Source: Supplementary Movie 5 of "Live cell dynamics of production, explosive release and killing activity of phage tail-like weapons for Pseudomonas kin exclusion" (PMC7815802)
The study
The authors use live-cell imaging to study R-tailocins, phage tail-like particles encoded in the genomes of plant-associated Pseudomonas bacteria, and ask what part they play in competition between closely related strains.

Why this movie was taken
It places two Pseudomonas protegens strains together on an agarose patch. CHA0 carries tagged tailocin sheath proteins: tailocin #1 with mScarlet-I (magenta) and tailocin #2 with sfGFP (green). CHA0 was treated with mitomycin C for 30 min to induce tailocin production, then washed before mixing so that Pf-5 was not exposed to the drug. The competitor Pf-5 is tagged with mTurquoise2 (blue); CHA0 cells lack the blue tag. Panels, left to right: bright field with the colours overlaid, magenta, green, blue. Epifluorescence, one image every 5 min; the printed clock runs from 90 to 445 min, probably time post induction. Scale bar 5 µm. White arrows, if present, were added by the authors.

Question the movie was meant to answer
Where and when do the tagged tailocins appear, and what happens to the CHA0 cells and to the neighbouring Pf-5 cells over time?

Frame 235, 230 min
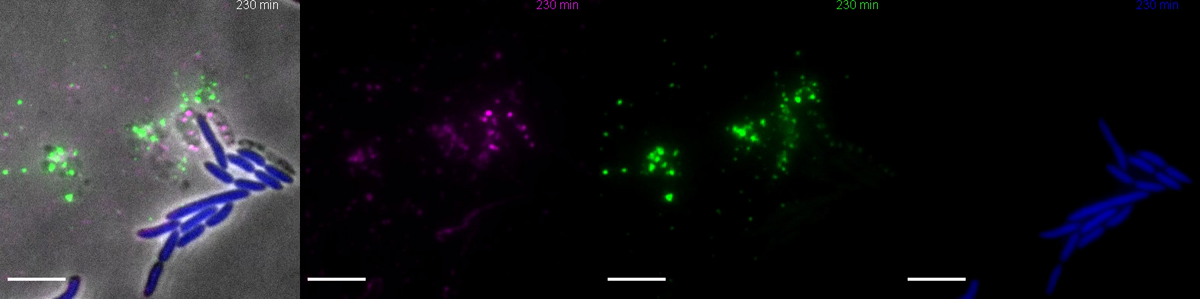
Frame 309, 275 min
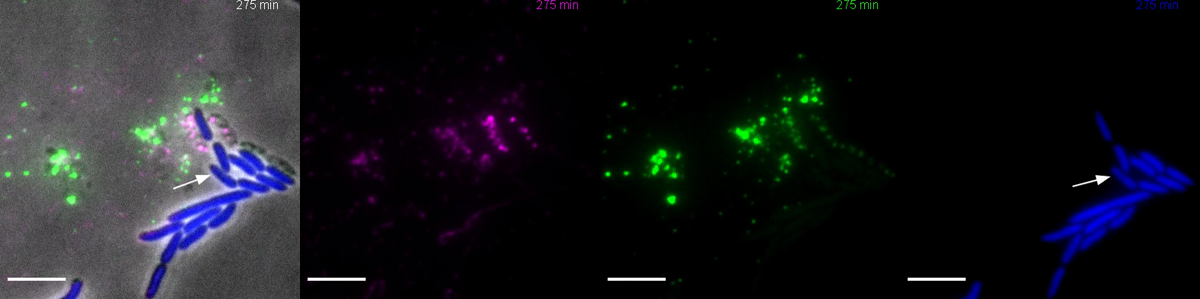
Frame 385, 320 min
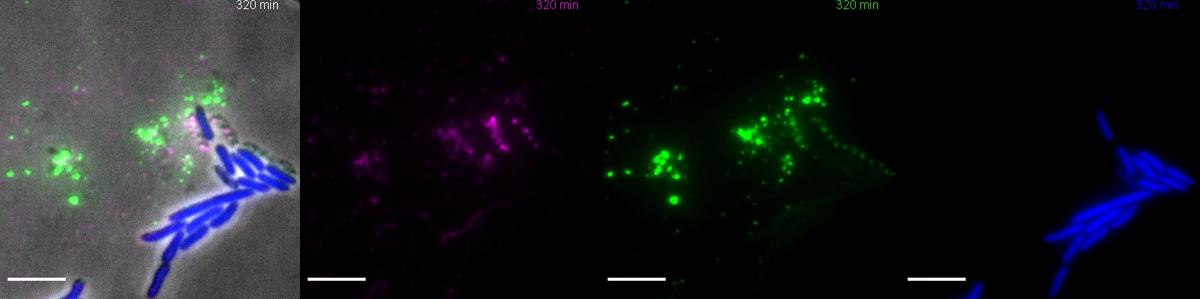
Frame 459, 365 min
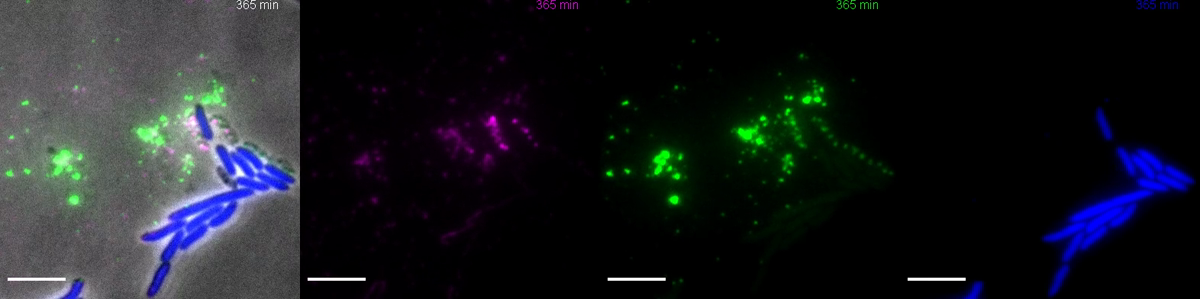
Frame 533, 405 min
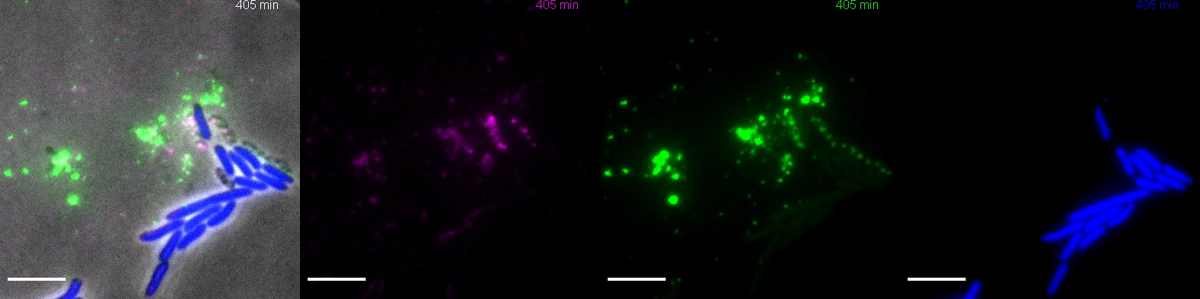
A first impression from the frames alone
Pf-5 growth stops across the field at about 220 min, yet all but one visible cell keep mTurquoise2 to the end. Seen: Pf-5 elongates steadily until the main CHA0 bursts, then is nearly static for over three and a half hours, with only one cell losing its label. Established: R-type particles can depolarise a cell with very few hits and need not open the envelope to large proteins. Inference: arrest may be the main killing outcome and lysis a rare, late by-product, so lysis counts would underestimate killing. Alternatives are reversible stasis, nutrient loss or another factor released by lysing CHA0.

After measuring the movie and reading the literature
Rival bacteria nearly stop growing but stay intact
After the tailocin-making bacteria burst, the neighbouring rivals in this one field almost stop lengthening within about 20 minutes, and 14 of 15 stay whole and labelled for hours; whether they are dead or paused, and what stopped them, was not tested.

What cannot be answered comes first. No file here tests whether the arrested cells can regrow, whether their membranes are depolarised, or whether the tagged strain without tailocin #1 would do the same. The cause of the arrest and the fate of the cells are therefore inference.

What is seen is solid for one field. Fifteen Pf-5 cells in two groups had been doubling in length in about 54 min; summed length went from 542 px at 210 min to 588 at 230 and then stayed near 600. The two groups slowed within about 10 min of each other. Fourteen of the 15 kept their label to the end. The stop is not complete: 13 of 13 measurable cells were slightly longer at 440 than at 250 min (median 9%), and three divisions finished after 220 min.

The reading that arrest is the main form of killing, with lysis rare, is not supported. The tagged particle kills less than one log of Pf-5 in liquid, against about three for the native one. With native particles lysis is common: by eye, two of three Pf-5 groups in Movie 9 lose all label, and in Movie 10 all central cells do, though a group at the top edge does not. Some label-keeping Pf-5 in Movie 9 regrow and divide, so keeping label does not mean death.

A narrower idea survives. In Movie 10 elongation is near zero at 150-180 min, before most label is lost, but only about five cells were scored. Arrest may come before lysis, so early ghost counts would miss affected cells.

The main rival is exhaustion of a small sealed patch. Without tailocin #1, Movie 11 also declines to zero, but gradually and about 100 min later; Movie 8 reads zero at 300-325 min on about five crowded cells, while its area was still rising to 300. The early, sharp fall in three of three movies with tailocin #1 leans towards a tailocin effect. The near-synchrony of the two groups, and of Movies 4 and 5 despite different burst times, leans towards exhaustion. I put them at about 45% and 40%.

The source paper shows this experiment in Fig. 5 and attributes weak killing to the tag; the passages read do not mention growth arrest. The nearest opened papers already report rapid depolarisation or permeability and a gap between intact and culturable cells. What remains new is the timing, from few cells.

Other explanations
Patch-wide resource exhaustion, about 40%. For: 4 mM sucrose patch in a sealed chamber; Movie 11 Pf-5 stop by about 375 min without tailocin #1, and CHA0 survivors in Movie 9 slow after about 270 min with ever shorter cells; both groups here stop within about 10 min of each other, and Movies 4 and 5 at a similar time though Movie 4 bursts start earlier; Movie 8 reads 0.00 at 300-325 min (about 5 cells, crowded). Against: the stop is about 100 min earlier and sharper than in Movie 11; Movie 8 area rises to at least 300 min. Cell density of the patches is unknown. || Another factor from lysing CHA0 or its other prophages, about 10%. For: these are present here and deleted in Movies 8 and 11. Against: the fall also occurs in Movie 10, where the siphovirus, myovirus and tailocin #2 are deleted (few cells). || Residual drug or light damage, about 5%. For: not excluded here. Against: over 100 min of prior growth here; Movie 11 induced the same way per the Methods. || Segmentation or display artefact: rejected; the same script finds growth before 210 min and in Movie 11.

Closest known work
Nearest opened: PMC8092213 (in part). Tailocin makes most P. syringae pv. phaseolicola cells permeable and redox-inactive within 3 min, and intact or redox-active cells far outnumber culturable ones. Same: looking intact and being culturable differ. Differs: dyes at fixed times, no growth tracking, another tailocin, most cells permeabilise. PMC12694933 (in part): review; one R-pyocin depolarises the cell and stops ATP production, so arrest without lysis is expected. PMC7815802 (opened): same movies, ghosts and viable counts. PMC6355985 and other hits not opened. What is left as new: per-cell timing of near-arrest relative to CHA0 bursts and label loss, in one tagged field and a few cells of other movies. Five title-and-abstract searches showed no such measurement; that is a limited search.

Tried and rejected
Blue area at half local maximum: inflated by merging and glare; replaced by per-cell length, kept only for Movie 8. CHA0 growth rates: noisy in Movies 8, 10, 11; used only for late slowing in Movie 9 with images. Movie 10 rates after 360 min scatter from -0.18 to 0.31 on about 3-4 objects, not interpreted. Cell 11 here is split by saturation after 350 min and cell 5 lyses, so both are left out of the length change; corner cell 16 is cut by the frame. Brightening as proof of life: rejected, since cell-free sfGFP debris brightens too. Bright-field darkness: rejected, since the display background falls from 162 to 84.

